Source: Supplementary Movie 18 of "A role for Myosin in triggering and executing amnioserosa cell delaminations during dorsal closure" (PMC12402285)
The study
The authors film living Drosophila embryos during dorsal closure, alter non-muscle Myosin activity in the amnioserosa (a temporary extra-embryonic tissue), and follow cells that leave the tissue and caspase activity.

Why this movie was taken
To follow caspase activity when Myosin activity is altered throughout the amnioserosa. The legend for Movie 18 gives AS-GAL4, ECad:GFP/UAS-Apoliner; UAS-ctMLCK (constitutively active Myosin light chain kinase, raising Myosin activity). Unsure: an extra Movie 1B may shift file numbers by one; the embryo could then be Movie 17, with UAS-MbsN300 (lowering Myosin activity) instead. Apoliner joins mRFP (red) and eGFP (green) by a caspase-cleavable link; after cleavage, eGFP moves into the nucleus. ECad:GFP, at cell junctions, is also green. Single panel, dorsal side imaged, projected confocal sections. Printed clock -30 to 210 min, about 2 min per frame; 0 min is when the two posterior spiracles first meet dorsally. Scale bar 10 µm.

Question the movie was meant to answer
Where and when does the caspase sensor change in the amnioserosa when Myosin activity is altered?

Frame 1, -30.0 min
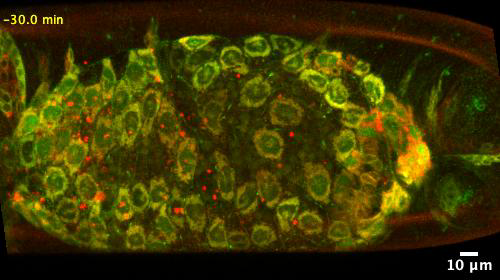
The amnioserosa still covers a broad dorsal gap, flanked by epidermis that normally advances to meet at the midline. Its large, flat cells help pull the flanks inward through actomyosin contraction, coupled by E-cadherin junctions. In wild-type embryos some cells delaminate during closure, and the tissue is later internalised and dies. This embryo is almost certainly the UAS-MbsN300 one, with Myosin activity lowered rather than raised: in the numbered series it follows the GC3Ai embryo and precedes a second perturbed Apoliner embryo whose cells are small and packed, as expected for ctMLCK. Its own widely spaced central cells fit that. MbsN300 reduces Myosin phosphorylation and slows amnioserosa contraction, whereas ctMLCK contracts the cells precociously to about half their normal area [PMC3997421].

Uncleaved Apoliner keeps mRFP and eGFP together on membranes, and cleavage sends eGFP into the nucleus. Most cells carry both fluorophores in a perinuclear ring, so much of the sensor is intact, yet some nuclei already contain eGFP, most clearly near the anterior end, suggesting some cleavage. Signal from other depths in the projection could contribute.

Central cells are widely spaced, while marginal cells are more crowded. Near the posterior spiracles, a compact mRFP-rich cluster may be dying or simply packed cells; the unperturbed Apoliner embryo also has an mRFP-rich posterior end, so this alone is not a Myosin effect. Scattered mRFP-only spots are probably cell debris or acidic compartments that quench eGFP. Junctional ECad:GFP is too faint here to trace most cell outlines.

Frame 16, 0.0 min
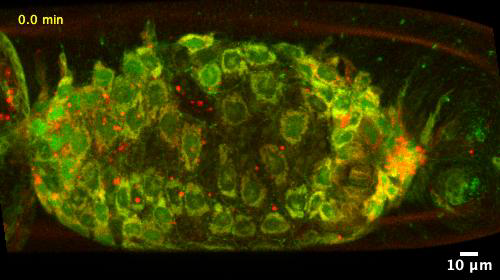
Closure is progressing from both ends. The two ring-like posterior spiracles have moved toward each other, matching the clock's zero, but the amnioserosa has shortened mainly at its anterior end, which recedes several times further than the posterior tip. Near both ends, cells pack tightly. Large cells in the posterior half narrow and join the crowded posterior rim, while central cells stay spread, so contraction is uneven. Slow, patchy contraction would fit lowered Myosin activity, although the advancing epidermis contributes too.

Sensor change is clearest anteriorly, where nuclear eGFP brightens first in a few cells and then across a cluster, suggesting regional caspase activation before internalisation. Cell stacking in the projection may exaggerate it. Most central cells keep perinuclear rings. The posterior cluster becomes more granular and mRFP-rich, consistent with fragmentation or acidified debris.

From about -14 min, a sensor-poor patch containing mRFP-only spots becomes distinct near the middle, then narrows. It may be a lost cell or a fold; delamination is unproven.

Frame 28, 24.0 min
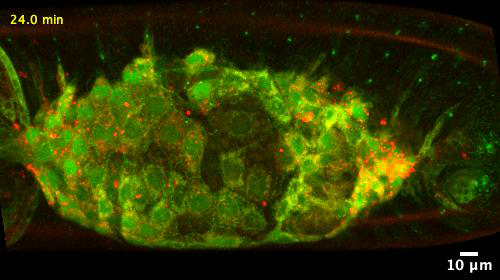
The amnioserosa keeps contracting unevenly while sensor cleavage appears to spread. Its posterior end tapers as the flanks close in. A large cell ahead of the posterior rim narrows over about 16 min and joins the crowded cells, its nucleus squeezed into an oval. Two or three central cells stay broad and dim, so neighbours probably shrink around them rather than the whole sheet contracting together.

Nuclear eGFP is now prominent across much of the anterior half and in some lateral and posterior-rim cells, while many perinuclear rings fade. This gradual change fits caspase activation spreading beyond the anterior cluster, although crowding also concentrates signal. The broad central cells change least, linking cleavage loosely with contraction but not showing which comes first.

In the posterior rim, mRFP-rich material gathers into a compact body by about 12 min and persists, possibly a dying or engulfed cell. The earlier sensor-poor patch narrows to a slit, while another dark gap widens centrally; neither proves delamination.

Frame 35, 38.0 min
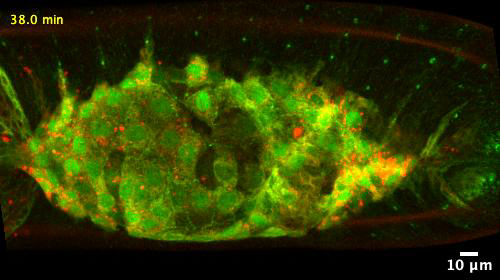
The amnioserosa is reorganising internally while it keeps closing from its flanks, which draw in by some 6-8 µm over this interval even though the ends hardly move. The broad, dim central cells lose much of their exposed area. Their crowded posterior neighbours spread or are drawn over that space, and a small central cell rounds beside the persistent dark gap. Contraction of the central cells or overlap by their neighbours could explain this, so the cells that had resisted narrowing are no longer exempt.

Just behind them, several perinuclear rings give way to filled eGFP nuclei, especially from about 30 min, extending probable caspase activation into the posterior half. The dimmest central cells still lack strong nuclear eGFP.

Among these posterior cells, an mRFP-rich mass loses its eGFP component, condenses by about 34 min and becomes a compact, isolated body by 38 min. A small dark space opens beside it, then largely closes. This fits a dying cell fragment being engulfed and acidified, with neighbours sealing around it, but delamination itself is not resolved.

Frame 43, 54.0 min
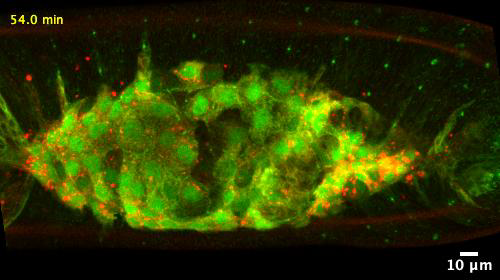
The amnioserosa keeps narrowing from its flanks, by some 7-10 µm over this interval, while its centre changes shape. Two dark gaps beside the dim central cells join by about 44 min, leaving an elongated sensor-poor space between the anterior and posterior cell masses. This could be a weakened contact pulled apart, but a deep fold, or a dip where the sheet passes between underlying organs, is at least as likely: junctions are not resolved here, and in an ECad:GFP embryo with the same Myosin perturbation the sheet stays continuous at similar times.

The central cells still lag in sensor cleavage. The small rounded cell beside the gap gains some nuclear eGFP and its perinuclear ring becomes less distinct, but the ring is not clearly lost. Another weakly eGFP-positive nucleus becomes visible in the formerly dim area from about 46 min. Caspase activation may be reaching the centre, though cells moving into focus would look alike.

The compact mRFP-rich body is sharp until 44 min. At 46 min it is gone, and a smaller, weaker body carrying both fluorophores lies about 5 µm away until about 54 min, so it may have broken up or sunk. By 52-54 min, rounded sensor-poor spaces open near the posterior-lateral rim, possibly vacuoles or gaps between dying cells.

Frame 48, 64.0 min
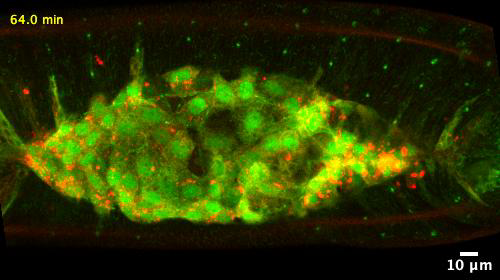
The amnioserosa is now closing faster: its width falls by about 8 µm in 10 min as both flanks draw in. The central sensor-poor space shrinks at the same time. The anterior cell mass extends over the curved dark margin along its posterior side, mostly by 58 min, and the elongated space shrinks to a narrow slit plus a separate rounded space. Residual contraction, cell spreading or a shallower fold could all do this, and reversibility fits a fold better than a tear.

Beside the rounded space, the dim central nucleus flattens from about 60 min, as if pressed by a large vacuole or deformed by neighbouring cells. Its eGFP remains weaker than in surrounding nuclei, so any sensor cleavage there is probably late or limited. The small cell nearby also keeps a visible perinuclear ring. Elsewhere, most nuclei stay filled with eGFP.

At the posterior rim, mRFP-rich material coarsens into larger rounded and elongated bodies, and a new compact one stands out among the posterior cells by 64 min. This suggests ongoing fragmentation and acidification, possibly inside phagocytes, but the engulfing cells are not visible.

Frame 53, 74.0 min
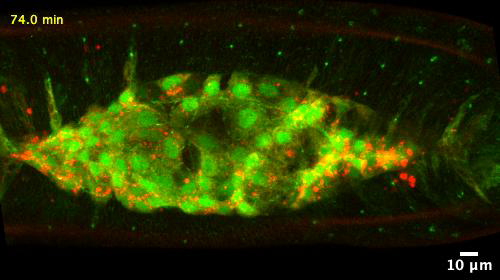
The amnioserosa keeps closing quickly, narrowing by about 9 µm in 10 min, mainly from its flanks, and its anterior end draws into a sharper point. The slit-like part of its central space closes at its narrow end while the rest rounds into an oval by about 68 min, then changes little. Such rounding suggests neighbours under residual tension, or a fluid-filled pocket, rather than active sealing. The separate rounded space beside the dim nucleus loses its sharp outline.

On one flank, a shallow dip between two marginal cells with strong nuclear eGFP deepens by 72-74 min into a notch. These cells lie outside a thin, punctate line that may be ECad:GFP at the epidermal edge, so they may already be tucked beneath the epidermis. Rounding or contraction of either cell could open the notch.

The sensor pattern barely changes, with the flattened central nucleus still weak, so cleavage appears close to its plateau. Fragmentation continues instead: mRFP-rich material next to the oval space condenses into one body by 70-72 min, and rounded bodies cluster just outside the posterior tip, consistent with acidified debris in unseen phagocytes.

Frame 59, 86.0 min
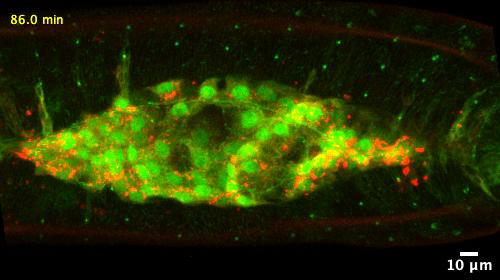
The amnioserosa keeps drawing in from its flanks, by about 9 µm over this interval, while its centre reorganises again. Beside the dim central nucleus, the rounded sensor-poor space that had become vague turns sharply bounded again by about 80-82 min, larger than before, and persists. Faint signal remains inside, so this may be a thinned cell, a large vacuole or a shallow depression over deeper tissue rather than a complete hole.

The smaller oval space changes the other way: its outline softens, and its interior gains weak signal by 84-86 min, perhaps as neighbours spread beneath or across it. The flattened nucleus between the two spaces becomes rounder, suggesting its deformation was partly mechanical and reversible. Its eGFP stays weaker than in its neighbours, and the wider nuclear pattern remains near its plateau.

The notch between the marginal cells narrows to a small enclosed opening at 86 min, so their contact is not simply lost. At the posterior tip, mRFP-rich bodies spread apart and some elongate, consistent with debris being moved, possibly inside unseen phagocytes.

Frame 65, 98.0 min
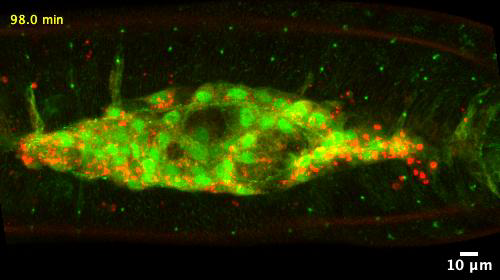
The amnioserosa keeps narrowing at close to its fastest rate, mainly along the flank opposite the marginal notch, while its two central spaces diverge. The smaller oval space shrinks steadily and mRFP-rich granules come to border it, consistent with neighbours closing over it or a collapsing vacuole. The larger space beside the dim nucleus stays open and gains a sharper outline from about 92 min, with that nucleus lying just inside its border. The space may therefore be one broad, thin cell, although a nucleus at another depth would project the same way. The nucleus still has weak eGFP, so cleavage or sensor level remains low there.

The marginal notch reopens at 88 min, persists to 96 min and is gone at 98 min, so the two cells remain neighbours.

At both tips, mRFP-rich strands give way to rounded bodies, and the anterior tip becomes blunter. More such bodies lie over the flanking epidermis, suggesting that fragmentation continues and debris is dispersed, probably by phagocytes such as haemocytes, which are unlabelled.

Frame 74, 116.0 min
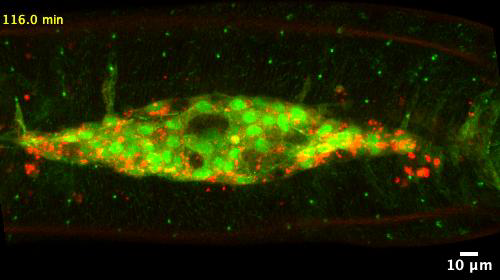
The amnioserosa loses roughly a fifth of its greatest width as both flanks draw in at about 0.6 µm/min, somewhat slower than before, while its length changes little. Epidermal advance and residual amnioserosa contraction could both drive this, so tissue with widespread sensor cleavage is still being compressed or internalised.

The larger central space flattens into a wide, sharp-edged oval, and the weak nucleus inside it blends into the cell mass beside it by about 110 min. The space outlasts the visible nucleus, which weakens the single-thin-cell reading; a fluid-filled pocket or large vacuole fits better. The smaller space pinches to a slit by 104 min, then rounds up again around mRFP-rich granules, so it was not closing for good.

Beside the posterior cells, a compact body carrying both fluorophores appears by 102 min and persists, probably a condensed dying cell not yet acidified. Nuclear eGFP remains widespread. At the posterior tip, mRFP-rich bodies gather into larger clumps, and others now lie just outside the anterior tip, consistent with debris clearance.

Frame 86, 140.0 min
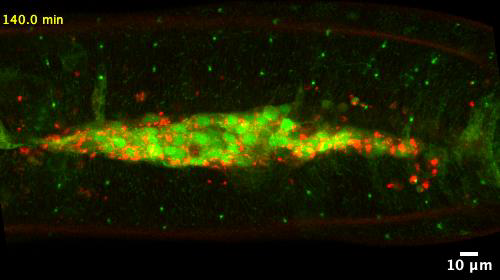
The amnioserosa keeps narrowing at about the same pace, roughly 0.6 µm/min, losing about a third of its greatest width as both flanks draw in, while its anterior tip recedes, mostly in the last few minutes. Late on, a diffuse haze lies outside the posterior part of one flank and dim, rounded eGFP-positive profiles lie outside the other. These are probably amnioserosa cells sinking beneath the epidermis, so internalisation seems to be under way, though deeper tissue or phagocytes containing sensor could look similar.

The larger central space gives way: it shrinks and fills with signal until it is barely recognisable at 140 min. The smaller one lasts, shrinking and dimming but still visible as a dark spot among the cells. Compression, collapse or cells moving across them would all fit; neither shows that a cell delaminated there.

Nuclear eGFP remains widespread but less crisply outlined as cells crowd. The compact body carrying both fluorophores is no longer distinct after about 124 min, and mRFP-rich bodies persist beyond the posterior tip, consistent with continuing breakdown and clearance.

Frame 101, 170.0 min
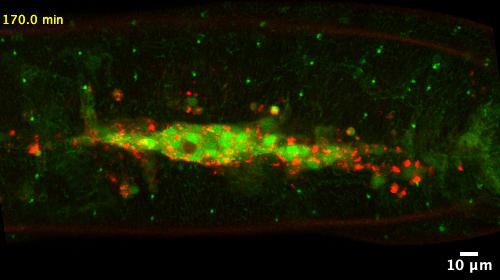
The amnioserosa is now shifting from a compacted tissue to a fragmenting remnant. It loses about a quarter of its greatest width, and its anterior tip withdraws steadily, leaving mRFP-rich clumps ahead of it. The posterior tail thins and loosens: by 166-170 min it is largely separate mRFP-rich bodies, some in two rough rows. Internalised cells are probably being broken down and acidified there, while the central mass stays more coherent.

eGFP still fills the centre, but individual nuclei are harder to distinguish, so crowding or nuclear breakdown now limits the sensor as a readout.

Beyond the flanks, clusters of mRFP-rich bodies collect from about 154-160 min, and rounded profiles about 5 µm across carry both fluorophores. One moves toward the midline; another becomes conspicuous by 160 min and persists. These could be apoptotic bodies or sensor-laden haemocytes.

The smaller central space persists and is larger and sharply rounded by 170 min; a vacuole or fluid-filled pocket remains plausible.

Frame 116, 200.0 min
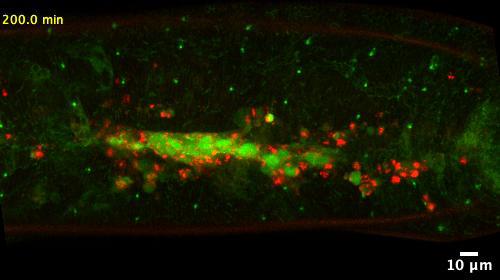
The amnioserosa remnant is now breaking up from its posterior end while its anterior part stays coherent. The central mass loses about a quarter of its width and its anterior tip recedes further. The posterior tail resolves into rounded eGFP-rich profiles separated by mRFP-rich bodies, and by 200 min a gap isolates the terminal debris. Loss of cell-cell adhesion in dying cells and phagocytic removal probably both contribute.

The last central space shrinks by 174 min and is largely gone by 180 min, consistent with collapse or compression of a vacuole or fluid pocket.

mRFP-rich bodies disperse along both flanks. Near the posterior tip, several gather within a rounded profile by 200 min, which strengthens the case for haemocytes carrying acidified corpses, though these are unlabelled. A faint strand links the mass to a persistent body carrying both fluorophores around 190-194 min, then weakens; a phagocyte process or a stretched fragment would fit.

Some large eGFP-filled profiles, probably nuclei, stand out again, so crowding had hidden at least some of them.

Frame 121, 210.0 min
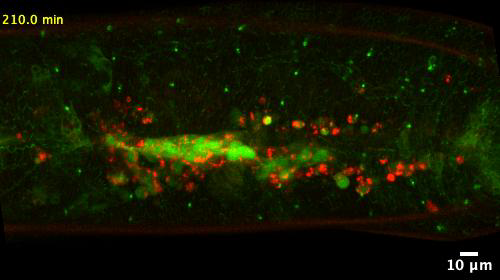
The amnioserosa remnant now splits into a bright anterior mass and a dimmer, disintegrating posterior cluster. A strongly eGFP-positive cell or nucleus joins the anterior mass at about 204 min, and by 206 min that mass ends in a smooth, tapered tip that then withdraws slightly. Residual tension in the last adherent cells may have pulled them away, and the cluster left behind blurs and dims. The anterior tip thins to a strand.

Near the posterior debris, an eGFP-rich profile elongates, becomes lobed at 206–208 min and rounds up by 210 min. This suggests a living, motile haemocyte carrying sensor more than a passive apoptotic body. The neighbouring profile ringed by mRFP-rich bodies stays put, as a phagocyte holding corpses might.

Over the whole movie, probable sensor cleavage starts anteriorly, reaches most of the amnioserosa well before internalisation is complete, and precedes fragmentation. In this probably MbsN300 embryo, lowered Myosin activity therefore does not prevent caspase activation. Nuclear eGFP spreads more widely here than in the unperturbed Apoliner embryo, but with one embryo of each and unmatched display settings, that difference cannot be attributed to Myosin.

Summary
The amnioserosa helps close the dorsal gap by contracting through E-cadherin-coupled actomyosin while the epidermis advances; it is then internalised and dies. The numbered series identifies this embryo as almost certainly UAS-MbsN300, with Myosin activity lowered. At -30 min the tissue was broad, and most cells showed perinuclear rings of largely intact sensor, with some nuclear eGFP anteriorly. By 0 min it had shortened, mainly at the anterior end, and an anterior cluster had brighter nuclear eGFP. Nuclear eGFP then spread, reaching the posterior half by about 30–38 min and levelling off by about 66 min, while a few broad central cells lagged. Contraction was uneven: central sensor-poor spaces opened, changed shape, and the last was gone by about 180 min. The flanks converged at roughly 0.5 µm/min until 54 min, at 0.7–1 µm/min until 98 min, at about 0.6 µm/min until 140 min, and more slowly after. Some marginal cells may already have lain beneath the epidermal edge by 74 min, and internalisation was more evident by 140 min. The compacted tissue fragmented from its posterior end after about 166 min. By 210 min, a bright anterior remnant, a dimmer posterior cluster and dispersed mRFP-rich bodies remained, consistent with corpse breakdown and phagocytic clearance.

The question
This movie answers where and when, but not why. Probable caspase activation begins anteriorly, is already suggested at -30 min, spreads into the posterior half by 38 min and is widespread by about 66 min, well before the tissue compacts (140 min) and fragments (after 166 min). It therefore appears in cells still within the amnioserosa, not only in internalised ones. A few central cells respond last and most weakly. So caspase activation is not abolished when Myosin activity is probably lowered. In the unperturbed Apoliner embryo nuclear eGFP also rises from about 0 min, but it covers at most about a tenth of any third of the tissue, against 30–40% here in the anterior and middle thirds; in the probable ctMLCK embryo it is already extensive at -40 to -24 min. These are single embryos with unmatched display settings, so the comparison suggests a Myosin effect without proving one. Other limits remain: projection and crowding can raise apparent nuclear signal, individual delaminations are not resolved, and mRFP-rich bodies report debris or acidification rather than cleavage itself.

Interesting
1. Broad central cells keep weak nuclear eGFP while crowded neighbours brighten (38–98 min). Stretched cells may resist caspase activation, or may just express less sensor. Confidence is moderate in the pattern, low in the cause. Test: measure the nuclear-to-cytoplasmic eGFP ratio per cell against its area in 3D, then laser-ablate junctions to change tension.

2. Rounded central sensor-poor spaces open, change shape and collapse (38–180 min) while the tissue keeps closing. They could be folds, vacuoles, fluid pockets or thin cells. A matching ECad:GFP embryo shows a continuous sheet over similar times, which favours folds or depth changes over rupture. Confidence is high that they occur, low on identity. Test: optical sections with a membrane marker and injected extracellular dye.

3. Rounded profiles carrying sensor and mRFP-rich bodies gather around the remnant, and one changes shape at 206–210 min. Haemocytes may be clearing and acidifying corpses, with eGFP quenched before mRFP. Confidence is moderate. Test: label haemocytes and lysosomes, or ablate haemocytes and see whether debris persists.

